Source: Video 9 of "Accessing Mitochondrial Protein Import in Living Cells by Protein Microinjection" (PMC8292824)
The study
The authors inject purified, dye-labelled proteins directly into the cytosol of living cultured human cells and follow them by confocal fluorescence microscopy, to study how proteins are delivered to mitochondria.

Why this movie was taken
It is one of a set comparing untreated cells with cells given translation inhibitors. This HEK293 cell was pre-treated with puromycin (20 µg/ml, about 20-30 min), which ends translation early and releases unfinished chains from ribosomes. The cell line stably expresses MTS-Dendra2, a fluorescent protein that labels mitochondria (green, left panel). The injected protein is MTS-SNAP-tag, carrying a mitochondrial targeting sequence (MTS) from COX8A and labelled with the far-red dye Rho14 (red, centre panel). The right panel is the merge; overlap looks yellow. Imaging starts after injection, one frame every 2 min; the printed clock (h:min) runs from 00:00 to 01:38. Scale bar 10 µm.

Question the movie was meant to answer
In a puromycin-treated cell, where is the injected protein relative to the mitochondria, and does its distribution change over time?

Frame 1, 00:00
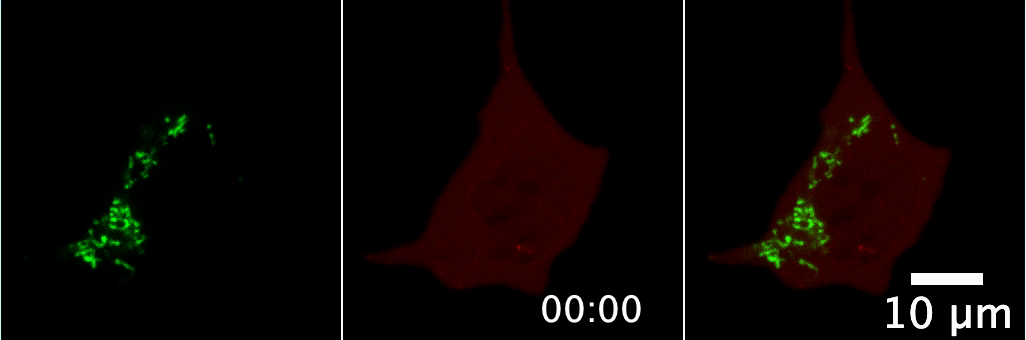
This HEK293 cell holds two mitochondrial-targeted proteins that arrive by different routes. The cell made MTS-Dendra2 itself, and this protein already marks the mitochondria. MTS-SNAP-tag was purified, dye-labelled and injected into the cytosol as a finished protein. From other work, a presequence like that of COX8A guides the chain through TOM and TIM23 into the matrix, and a folded domain must first be unfolded, mainly by mtHsp70, with membrane potential helping (PMC6529458). Puromycin releases unfinished chains from ribosomes, so the experiment asks whether injected protein reaches mitochondria when normal translation, and any import coupled to it, is disrupted.

At the start, the injected protein has spread through the whole cell, including its thin processes, with almost no enrichment on the mitochondria: signal there is only about 2% above the cytosol beside them. The mitochondria, short rods and clusters along one side of the cell, do not look like dark gaps either, as they would if the protein were simply excluded, so a little may already have bound. The protein also enters the nucleus, a slightly dimmer region whose darker patches are probably nucleoli that exclude it. One small bright streak at the lower nuclear pole lies away from labelled mitochondria and may be aggregated or trapped protein. MTS-SNAP-tag thus begins as a mostly soluble pool.

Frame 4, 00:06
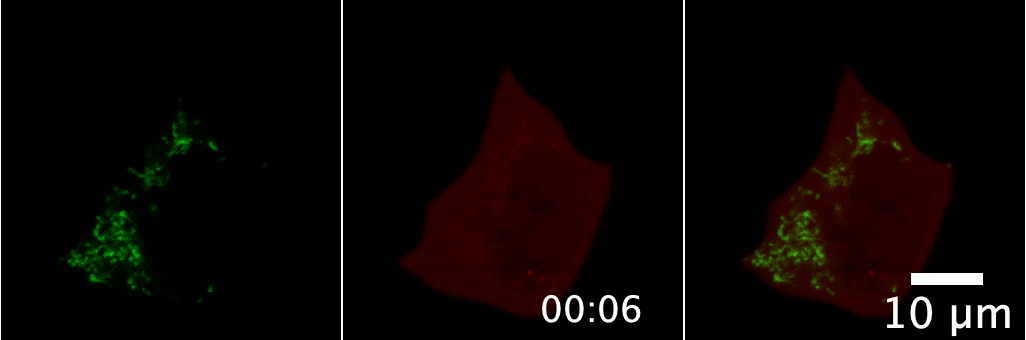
The injected MTS-SNAP-tag is still almost all soluble, but a faint mitochondrial pattern is already emerging. Signal on the mitochondria has risen to about 9% above the cytosol beside them, and its fine structure now weakly follows MTS-Dendra2, first around the upper cluster and, by 00:06, in the lower cluster too. It is too faint to outline single rods by eye. The gain is unlikely to be bleed-through, because the Dendra2 signal on mitochondria fell over the same minutes. Binding or import has therefore probably begun, though these frames cannot tell the two apart. Diffusion alone should bring this protein to mitochondria within seconds, so a slower step such as receptor engagement, unfolding or translocation probably limits the gain.

The nucleus stands out more clearly as a dimmer region with dark, nucleolus-like patches; injected protein is still present inside it. The bright streak shrinks to a dot but keeps its place within or over the lower nuclear pole, as expected of trapped or aggregated material rather than protein in transit to mitochondria.

The thin processes disappear mostly within four minutes, while more, finer mitochondria come into view. The cell may be retracting, but a focal shift could explain both, so this is not evidence of mitochondrial remodelling.

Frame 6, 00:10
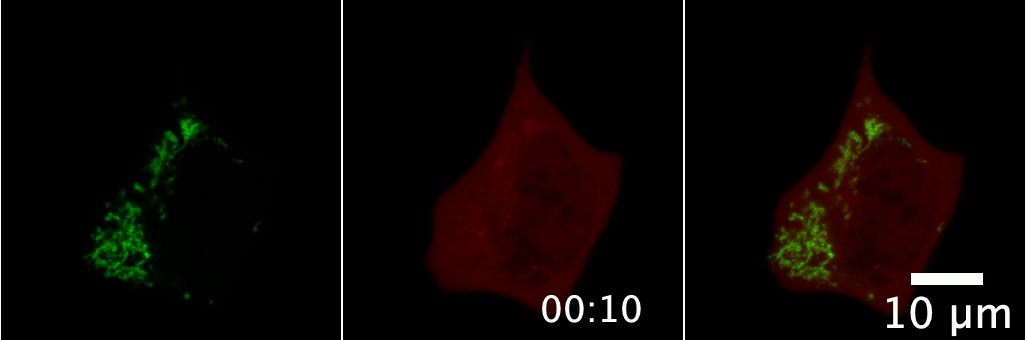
The injected MTS-SNAP-tag is gathering on the mitochondria, although most of it remains soluble. By 00:10 signal on them is about 14% above the cytosol beside them. A patch over the upper cluster at the nuclear edge is the clearest sign, and a streaky band follows the mitochondria beside the nucleus. The match is weaker in the large peripheral cluster, but it is present there too, so the change is not confined to one spot. Bleed-through should follow Dendra2 brightness, yet the lower cluster, the brightest in MTS-Dendra2, shows the weaker match, so this is an unlikely cause. Perinuclear vesicles could add to the signal, and surface-bound protein would look the same as imported protein here.

The upper process is visible again while the peripheral corner loses its point and its mitochondria lie further inward. The earlier loss of processes was therefore not steady retraction of the whole cell; local edge movement and focal drift probably both contribute. The mitochondria keep rearranging without obvious fragmentation.

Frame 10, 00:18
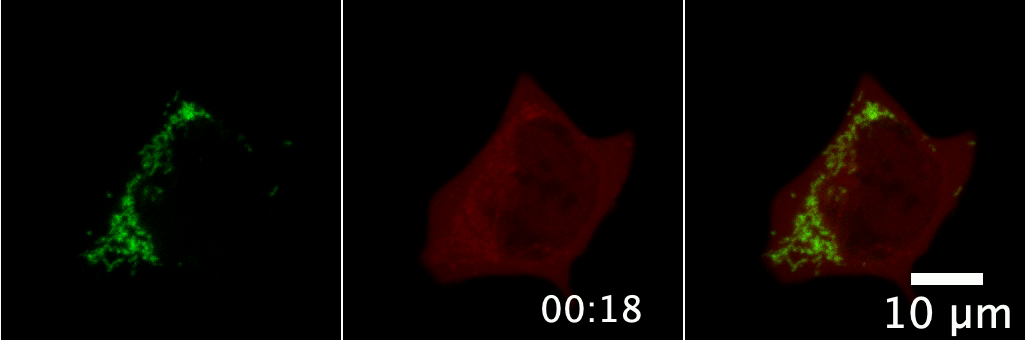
The mitochondria now carry visibly more injected MTS-SNAP-tag than their surroundings: by 00:18 the excess is about 21%, against 14% eight minutes earlier. The patch over the upper cluster persists and stays with it as the cell changes shape, so it is not flicker. A mottled texture fills the cytoplasm beside the nucleus and in the lower cluster and follows the MTS-Dendra2 pattern in both places, though single rods are hard to pick out in such crowded regions. This fits steady binding or import despite puromycin, with most protein still soluble. Perinuclear membranes may add to the mottling beside the nucleus. Tiny spots at the lower nuclear margin lack MTS-Dendra2 and are probably aggregates or vesicles, showing that not every bright spot is mitochondrial.

The mitochondria draw into a more continuous band along the nucleus, without clear fragmentation. The upper process shortens sharply between 00:14 and 00:16 while the opposite corner and a lower process extend, so the cell is still actively remodelling its edge rather than simply rounding up after injection and puromycin.

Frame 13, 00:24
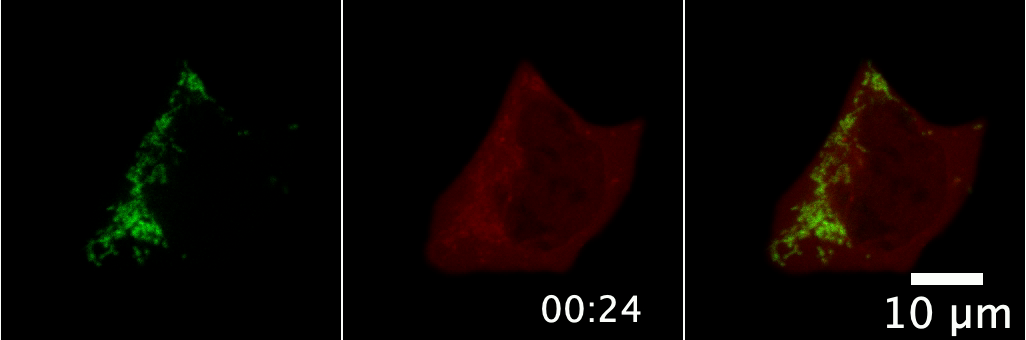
The injected MTS-SNAP-tag now marks individual mitochondria where they are well separated, though most of it remains soluble. From about 00:22 faint lines match the short rods fanning into the lower peripheral corner, and small spots match several isolated mitochondria on the far side of the nucleus, where the protein is 1.3 to 1.7 times the local cytosol by 00:24. These lie away from the crowded perinuclear membranes, so vesicles are a poor explanation there. The upper patch also spreads toward the tip of the cell as the upper mitochondrial cluster loosens and moves there, so the protein travels with the organelles. Together these favour mitochondrial binding or import despite puromycin, but do not separate surface-bound from imported protein.

The lower process retracts mainly between 00:20 and 00:22, so its extension was brief. The mitochondria shift and rearrange as short rods and loops, with no sign of collapse or widespread fragmentation.

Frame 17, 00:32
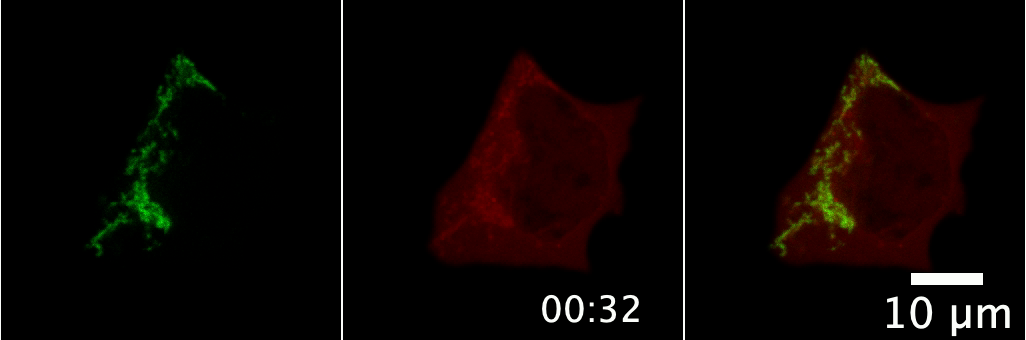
The injected MTS-SNAP-tag outlines individual mitochondria more clearly, continuing a gain that has not paused: signal on them is now about 28% above the cytosol beside them. It runs as a continuous line along the mitochondrial strand reaching into the lower peripheral corner, along the tapered strand at the upper nuclear edge, and through the large lower cluster. Over the same minutes MTS-Dendra2 on the mitochondria dims slightly, so bleed-through or better focus does not explain it. A large soluble pool remains, consistent with slow binding or import; neither can be distinguished at this resolution.

Not all the structure is mitochondrial. Mottling extends between the mitochondrial band and the nucleus, and a thin rim follows parts of the nuclear margin without MTS-Dendra2, so some protein may be on the nuclear envelope, ER or vesicles.

Mitochondria thin into strands at both ends of the band without widespread fragmentation. The far cell edge indents from about 00:28 and is deeply notched by 00:32, showing continued local retraction.

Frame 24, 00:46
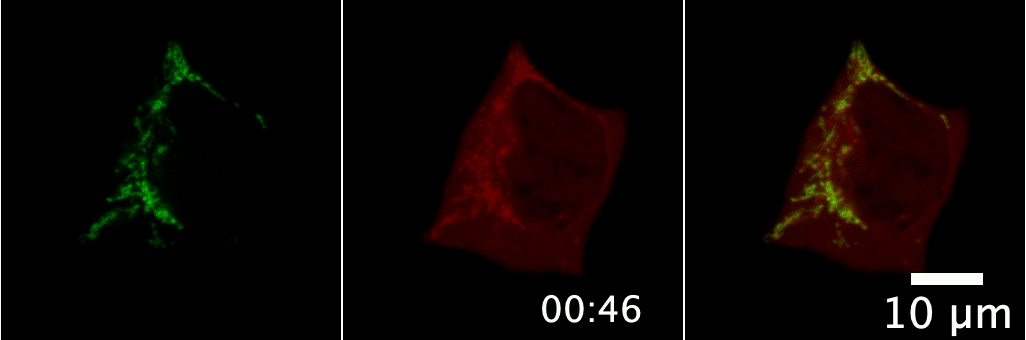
The injected MTS-SNAP-tag continues to build up on mitochondria, which now carry about 40% more of it than the cytosol beside them. From about 00:40 it sharpens along the large lower cluster and the strand reaching the peripheral corner, and by 00:46 it also follows the upper strand skirting the nucleus. This gradual gain fits slow import or surface binding of a finished protein, which would not need ongoing translation, but the frames cannot tell the two apart.

Much of the protein is still soluble, and the nuclear pool persists. Some mottling beside the nucleus, the nuclear rim and scattered spots lack MTS-Dendra2, so a second, non-mitochondrial population probably remains.

The mitochondria loosen from the dense lower cluster into shorter pieces, though focus may contribute. One reappears in the far corner by 00:36, after the corner briefly held none in view, and persists; it is about 1.6 to 1.8 times richer in injected protein than the cytosol around it, a clean case of association away from the perinuclear crowd. The notch fills by about 00:40, so that retraction was transient.

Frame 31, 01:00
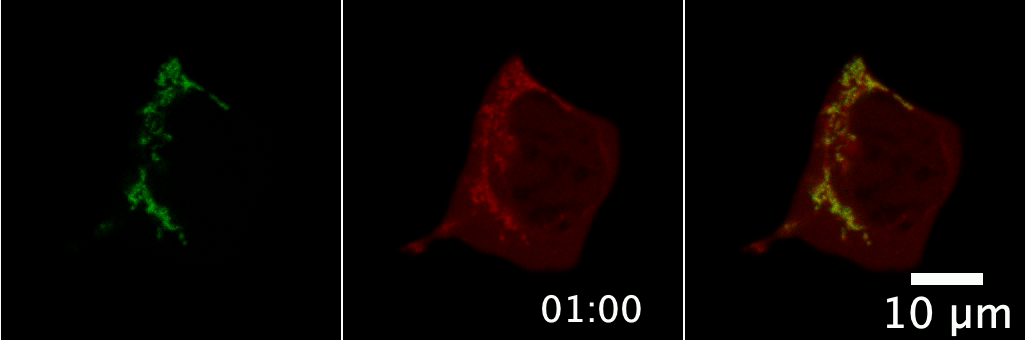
The mitochondria keep gaining injected MTS-SNAP-tag, and by 01:00 they hold about 1.5 times the signal of the cytosol beside them. The protein picks out short rods and clumps along most of the band as well as the strand skirting the upper nucleus. Protein and MTS-Dendra2 stay matched as these mitochondria rearrange, which supports a stable association, although surface-bound and imported protein still look alike. A soluble pool remains in the cytosol and nucleus, so the transfer is slow and incomplete after an hour.

A separate population persists: a diffuse patch beside the middle of the nucleus keeps its place with little MTS-Dendra2, probably vesicles, Golgi-region membranes or aggregates.

The cell also begins to contract, its area in the section falling by about a tenth from 00:46. The lower peripheral corner narrows into a thin process by 00:56 and ends in a small bulb at 01:00. The bulb is rich in injected protein, while the MTS-Dendra2 there fades abruptly after 00:58, so mitochondria may have left it or the focal plane. The band also thins at its middle, a gap opens in the upper strand by about 00:58, and the isolated far-corner mitochondrion disappears by 00:52, by movement or focus.

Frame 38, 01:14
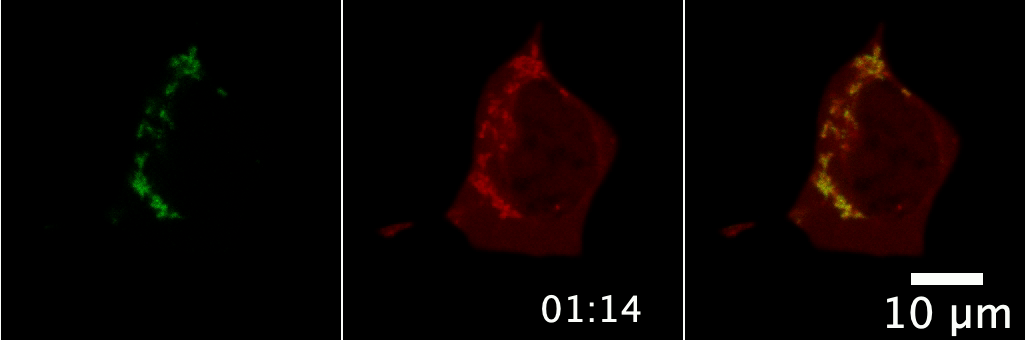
The mitochondria keep accumulating injected MTS-SNAP-tag, and by 01:14 they carry it as crisp short rods and clumps, especially in the upper and lower clusters. They now hold about 1.65 times the signal of the cytosol beside them. MTS-Dendra2 does not brighten in parallel, so bleed-through or better focus is an unlikely cause. The two proteins also move together: the upper strand skirting the nucleus, already parted from its cluster, shortens to a spot, and the injected protein's line shrinks with it. This supports stable binding or import despite puromycin, still without separating the two. Soluble protein persists in cytosol and nucleus, and the diffuse perinuclear patch and a bright spot at the lower nuclear margin still lack matching MTS-Dendra2.

The mitochondrial band opens into separate groups, through rearrangement, fission or focus. The thin lower process loses its visible link to the bulb by 01:04 and its base retracts; the bulb may be severed or joined by an unresolved tether. From about 01:06 a thin MTS-Dendra2 rod shows inside the bulb, so it probably holds a mitochondrion of its own. Meanwhile the upper tip extends a new process from about 01:04, so the cell edge remains active.

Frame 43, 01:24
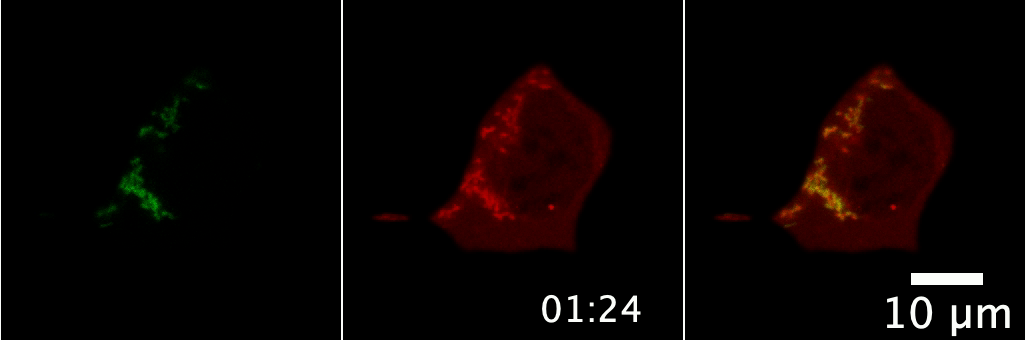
The mitochondria now carry the injected MTS-SNAP-tag as a stable label: wherever they go, the protein goes with them. Mitochondria appear in the lower peripheral corner, faintly at 01:16 and clearly by 01:18, by moving in or coming into focus, and MTS-SNAP-tag brightens there along the same short rods marked by MTS-Dendra2. This matching in a thin region away from the perinuclear membranes strengthens the case for binding or import despite puromycin, without showing which. The gain over these ten minutes is modest, and part of the brightening is shared: soluble protein in the cytosol also rises by about a tenth as the cell's area in the section shrinks by a similar fraction, probably because contraction concentrates it.

The bright spot at the lower nuclear margin persists without MTS-Dendra2, probably an aggregate or vesicle. The diffuse perinuclear patch is less distinct, perhaps through focus.

The upper process, longest at about 01:16, retracts by 01:20, and the mitochondrial cluster beneath it thins and dims. The lower corner extends toward the bulb from about 01:18, but no link is visible. A gap opens in the mitochondrial band by 01:22, through movement, fission or focus.

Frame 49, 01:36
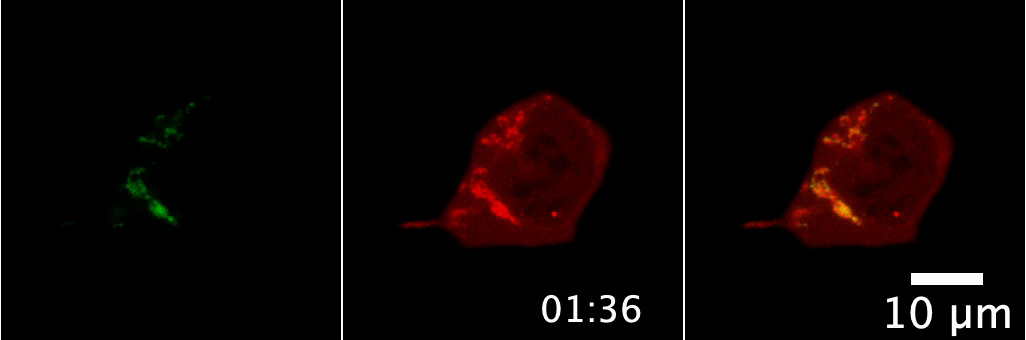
The whole cell is contracting and rounding, and this accounts for most of the brightening of injected MTS-SNAP-tag since 01:24. Its area in the section falls by about a tenth, while soluble protein rises about 24% and protein on the mitochondria about 32%. The same amount is probably being concentrated into a more compact, thicker cell, though a focal change could contribute. The mitochondria still gain a little more than the cytosol, from about 1.70 to 1.83 times the signal beside them, and MTS-Dendra2 does not rise to match, so slow binding or import despite puromycin probably continues. Packing adds to this, because from about 01:28 loose rods in the lower cluster draw together into a dense bar beside the nucleus. The soluble cytosolic and nuclear pool persists, so transfer remains incomplete.

The spot at the lower nuclear margin stays free of Dendra2, and small spots at the far cell edge also lack it, supporting a minor non-mitochondrial population.

The peripheral bulb and most of the corner mitochondria vanish together at 01:28 and return at 01:30, which points to focus. By 01:36 a continuous thin process joins the bulb to the cell, so the bulb was probably tethered all along rather than severed. The upper tip meanwhile retracts and rounds.

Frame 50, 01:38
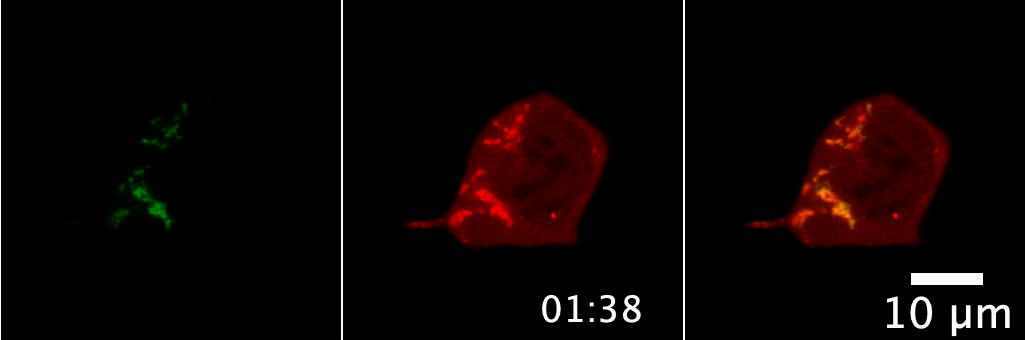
By the last frame the mitochondria hold the injected MTS-SNAP-tag as a clear, stable label, although two minutes adds little to the slow gain. The peripheral corner shows the main change: its mitochondria brighten in MTS-Dendra2 and MTS-SNAP-tag together, so rods moved in or came into focus rather than suddenly taking up protein. The dense bar beside the nucleus also loosens into broader clumps, and both proteins follow the new shape, as expected if they sit on the same organelles.

Over 98 minutes the injected protein went from an almost uniform pool to a mitochondrial pattern despite puromycin. Ongoing normal translation is therefore probably not strictly required for this association, though the movie does not show how completely puromycin blocked it, or whether the protein is in the matrix or on the surface. Soluble protein remains in cytosol and nucleus, and the Dendra2-free spot at the lower nuclear margin persists, so delivery is incomplete.

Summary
This HEK293 cell received MTS-SNAP-tag as a finished protein, while its own MTS-Dendra2 already marked the mitochondria. From other work, a presequence leads the chain through TOM and TIM23, with unfolding driven mainly by mtHsp70 and helped by membrane potential (PMC6529458). At 00:00 the injected protein filled cytosol and nucleus almost evenly, with signal on mitochondria only about 2% above the cytosol beside them. A weak mitochondrial pattern was measurable by 00:06 (about 9%) and visible by 00:10 (14%). It reached 21% at 00:18, marked separate rods and isolated mitochondria from about 00:22, and rose to 1.4 times the adjacent cytosol at 00:46, 1.65 at 01:14 and 1.9 at 01:38, with no clear plateau. Diffusion should take seconds, so a slower step, perhaps receptor engagement, unfolding or translocation, probably sets this pace. A soluble pool remained throughout. From about 00:46 the cell also contracted, losing roughly a third of its area in the section by the end, and its mitochondrial band broke into separate clumps, through movement, fission or focus. In the last 15 minutes cytosolic and nuclear signal rose too, probably because the cell became more compact, so late brightness alone overstates uptake.

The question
The injected protein starts evenly spread, with almost no mitochondrial enrichment (00:00), and its distribution clearly changes: it follows the mitochondria weakly by 00:10, clearly by 00:24, and strongly at 01:14 and 01:38, while some stays in cytosol and nucleus. The movie answers location and change over time clearly for this cell. The strongest evidence is rising contrast between mitochondria and cytosol within the injected protein's own signal, since Dendra2 dims and cannot supply it by bleed-through. In the study's companion movies, SNAP-tag without an MTS stayed excluded from mitochondria throughout, so the MTS is probably needed. In the untreated cell, mitochondria began darker than the cytosol and were only evened out by about 00:16; they were 20% brighter at 00:30, a level this cell reached before 00:20. The cycloheximide cell also reached about 20% at 00:30. Association therefore appears earlier after puromycin, but this is one cell per condition and the delay between injection and first frame is unknown. Mechanism is answered only partly. In the cell treated with CCCP, which collapses membrane potential, enrichment stayed near 10 to 25% for over three hours, so most of the gain here probably needs an energised membrane, as import would; the images alone do not show protein in the matrix, and puromycin's effectiveness is not shown.

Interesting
First, puromycin seems to hasten association rather than block it. In yeast, ribosomes sit at TOM through their nascent chains and leave when those chains are released (PMC5623831), so puromycin might free import sites that cycloheximide would leave occupied. This is a guess. Many timed injections per drug, with a measure of remaining translation and of ribosomes at mitochondria, would test it.

Second, injected protein remains in cytosol and nucleus at 01:38. It could be folded, missing its MTS, or waiting at a saturated import step; that a pool persists is certain, the cause is not. Some also forms Dendra2-free spots, notably one at the lower nuclear margin, which stays put from about 00:46; a bright speck lay at this nuclear pole from the first frame, though the two cannot be linked with certainty. It could be an aggregate or a vesicle. Lower doses, a destabilised SNAP-tag, photobleaching the nucleus, and LAMP1, LC3 and ubiquitin markers would help.

Third, Dendra2 on the mitochondria in view dims by about a third between 00:18 and 01:38, and fewer mitochondria remain in the section. Photobleaching or focus is most likely; reduced resupply under puromycin is possible, though a stable protein should fade slowly. Unimaged treated cells, z-stacks and a membrane-potential dye such as TMRM would separate these and show whether the mitochondria stay energised.

